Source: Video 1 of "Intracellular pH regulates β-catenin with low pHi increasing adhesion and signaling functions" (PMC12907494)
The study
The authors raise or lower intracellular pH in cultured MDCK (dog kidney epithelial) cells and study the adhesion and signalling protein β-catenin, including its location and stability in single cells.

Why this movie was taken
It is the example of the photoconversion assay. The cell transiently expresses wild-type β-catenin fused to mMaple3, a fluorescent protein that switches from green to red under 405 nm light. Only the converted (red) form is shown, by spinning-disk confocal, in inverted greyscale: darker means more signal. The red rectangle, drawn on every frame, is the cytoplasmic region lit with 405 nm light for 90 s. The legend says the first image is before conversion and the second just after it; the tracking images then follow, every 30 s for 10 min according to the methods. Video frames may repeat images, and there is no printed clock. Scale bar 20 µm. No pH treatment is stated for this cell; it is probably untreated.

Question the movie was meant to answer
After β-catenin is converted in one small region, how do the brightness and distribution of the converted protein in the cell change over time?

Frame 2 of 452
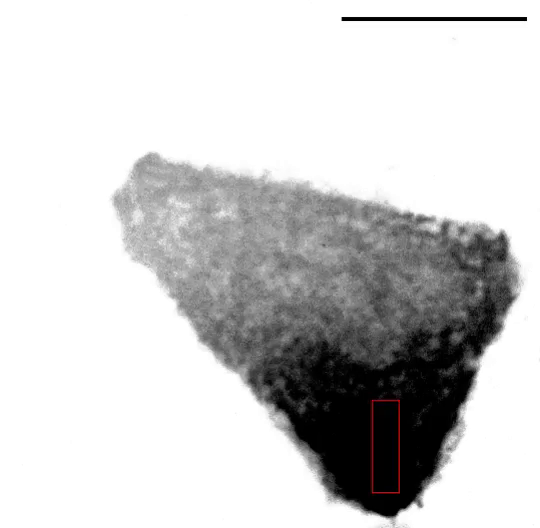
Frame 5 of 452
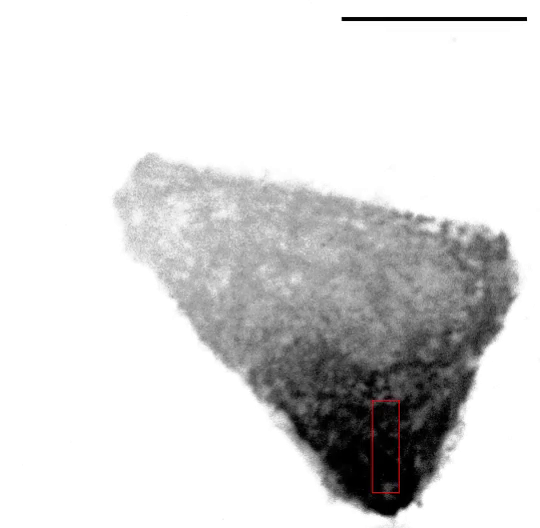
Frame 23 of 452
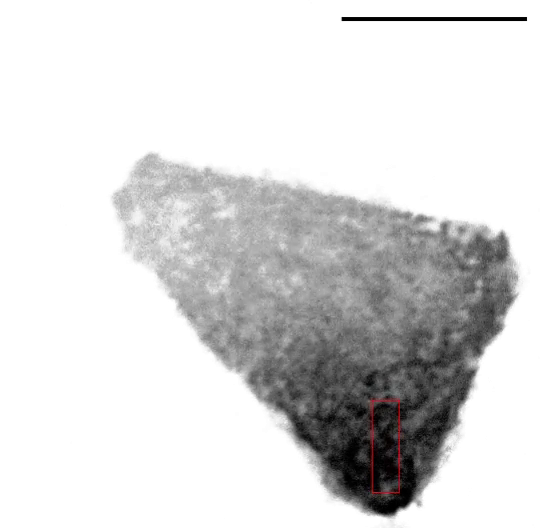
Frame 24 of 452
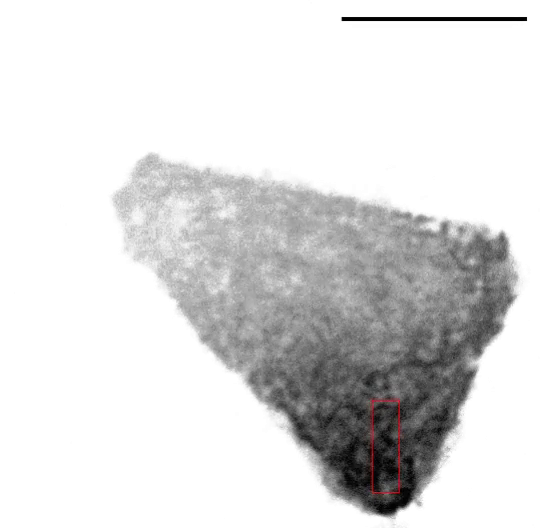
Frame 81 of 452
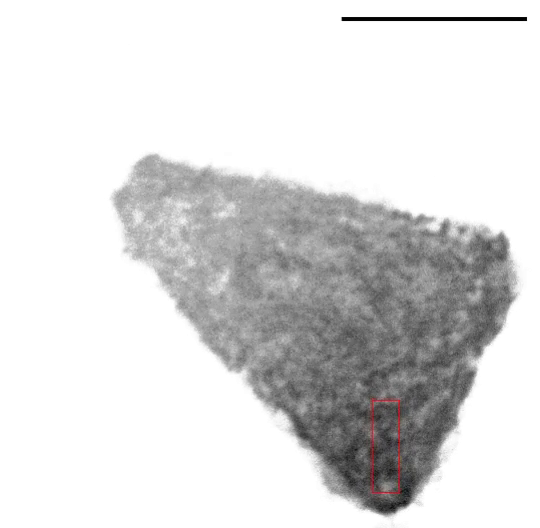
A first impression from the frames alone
Converted β-catenin reverses its nucleus-to-cytoplasm contrast, ending enriched in the nucleus. Frames show the nucleus as the palest region bordering the source at first, level with its flank near frame 138, and clearly richer with a sharp border by frames 278-452 (my notes estimate about 0.55 to 1.3 on the display scale). Passive levelling should approach equal accessible concentration, and uniform bleaching cannot reverse a ratio. In unstimulated HAP1 cells endogenous β-catenin is nuclear-depleted, about 0.65 (PMC8341982, cited in the notes). Inference: this cell either retains the protein in the nucleus (TCF/LEF or other partners, perhaps saturated export or degradation on overexpression) or its cytoplasm offers less free volume. In this assay, cytoplasmic loss read as degradation would include substantial nuclear import.

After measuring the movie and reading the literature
Lit β-catenin spreads and settles in the nucleus
In the one cell filmed, β-catenin switched to red at one tip leaves the nucleus paler than the surrounding cytoplasm on average at first and richer at the end; the change is real, its size and cause cannot be read from this movie, and it resembles what is already known for overexpressed β-catenin.

The tests that would decide the cause are missing: the movie has no DNA marker, green-form image, z-stack or inert fusion, and there is only one cell.

In that cell the converted β-catenin begins at the lower tip, and the nucleus starts paler than the cytoplasm around it on average. By the end it is the darkest large compartment, with a sharp two-lobed outline. The nucleus-to-ring ratio goes from 0.77 at frame 5 through 1.01 at frame 81 to 1.45 at frame 452. Seven of 12 border sectors start below 1 and all 12 end above it. Late in the movie 45 of 49 nuclear tiles brighten against 2 of 80 cytoplasmic tiles, which uniform bleaching or flicker cannot do. Sixty random cytoplasmic discs change by -0.15 to +0.07; some cross 1, but only by such small steps, against +0.66 for the nucleus.

Several measurements limit the claim. The left and top flanks were never clearly darker than the nucleus, so the reversal belongs to the source-facing and right sides. With smaller masks the starting ratio is 0.92-0.95, although the rise remains. The knob below the nucleus does not gain. Background is clipped to zero, so the displayed ratio is probably inflated; an offset of 110 grey levels would give 0.89 to 1.21. Direction is safe, size is not.

The likeliest reading is ordinary: protein spreads, enters the nucleus slowly, and nears the distribution of an overexpressed fusion. The first reader judged the end state against endogenous β-catenin in unstimulated HAP1 cells. That same paper finds 1.08 after WNT3A and above 1 when degradation is blocked. The nearest work, PMC5161448, reports faster import than export, a retained pool, and nuclear overexpressed β-catenin without a signal.

Binding, free volume and degradation confined to the cytoplasm remain untested as causes. Focus drift is unlikely but not excluded.

The source already plots the nuclear gain in Figure 7, with a control plateau of 1.10 after normalisation. It does not plot the ratio. Figure S8 shows that mMaple3 alone also loses about a fifth of its cytoplasmic signal, but gives no nuclear trace. The paper cautions that decay includes diffusion and bleaching. What remains is modest: in this cell some cytoplasmic loss probably reflects import. How much that affects the published half-lives is unknown; nuclear traces from the mMaple3-alone and H36R cells would be a cheap first test.

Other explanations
Rivals 1-3 concern the cause of the final ratio, inside or beside the main account; none is tested.
1. Unequal accessible volume or thickness, no specific retention: about 35%. For: pale holes in the cytoplasm, paler thin left side; the true ratio may be near 1.2. Against: EGFP is equally distributed in COS-7 (PMC2843706), though that is another cell type and a smaller protein.
2. Specific nuclear retention: about 25%. For: retained pool in PMC5161448. Against: no test here.
3. Loss confined to the cytoplasm, by degradation: about 20% as main cause. For: late ring loss with a level nucleus. Against: the early nuclear rise needs import; mMaple3 alone also loses about 20% of cytoplasmic signal in Figure S8, so loss is not specific to β-catenin.
4. Focus drift: about 10%. For: 2.7 px lateral drift, cytoplasmic texture changes (late-template correlation 0.52 near the start), no z-stack. Against: nuclear-region texture already matches the late template at 0.68, and the change is smooth.
5. Uniform bleaching, flicker or rescaling: under 5%. It cannot raise 45 of 49 nuclear tiles while 78 of 80 cytoplasmic tiles do not rise.

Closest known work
Nearest: PMC5161448 (opened). YFP-β-catenin; bleaching shows import faster than export and a retained nuclear pool; it states that transiently overexpressed β-catenin lies throughout the cell including the nucleus. Same: nuclear presence without a stimulus. Differs: bleaching, other cells. Left as new: only a photoconversion record of the ratio reversing in one MDCK cell.
PMC12907494 (source, opened): same assay and cell type; plots the nuclear rise, not the ratio.
PMC8341982 (opened): endogenous SGFP2-CTNNB1 in HAP1, 0.652 unstimulated, 1.08 after WNT3A, above 1 with S45F or CHIR99021. Ratios above 1 are known; 0.652 is the wrong baseline for an overexpressed fusion.
PMC2843706 (opened): EGFP-LC3 about 1.8-fold nuclear while EGFP is equal.
PMC5717399 (listing only): Twa1/Gid8 as nuclear retention factor. Krieghoff 2006 and Jamieson 2011, cited in PMC5161448, were not opened.

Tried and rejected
My draft said that no sham disc crosses 1; that was wrong and is replaced by the count of 60 random discs. Rejected: that the late mask alone makes the rise (ellipse and mid-movie masks); that it is only the source gradient (distance-matched bands); that repeated frames distort it. Without a firm answer: the hidden display offset (107-213 grey levels); the focus test by texture, which leans against drift. A guessed paper, PMC3256881, was not in the open collection; the armadillo-repeat transport search found nothing closer.

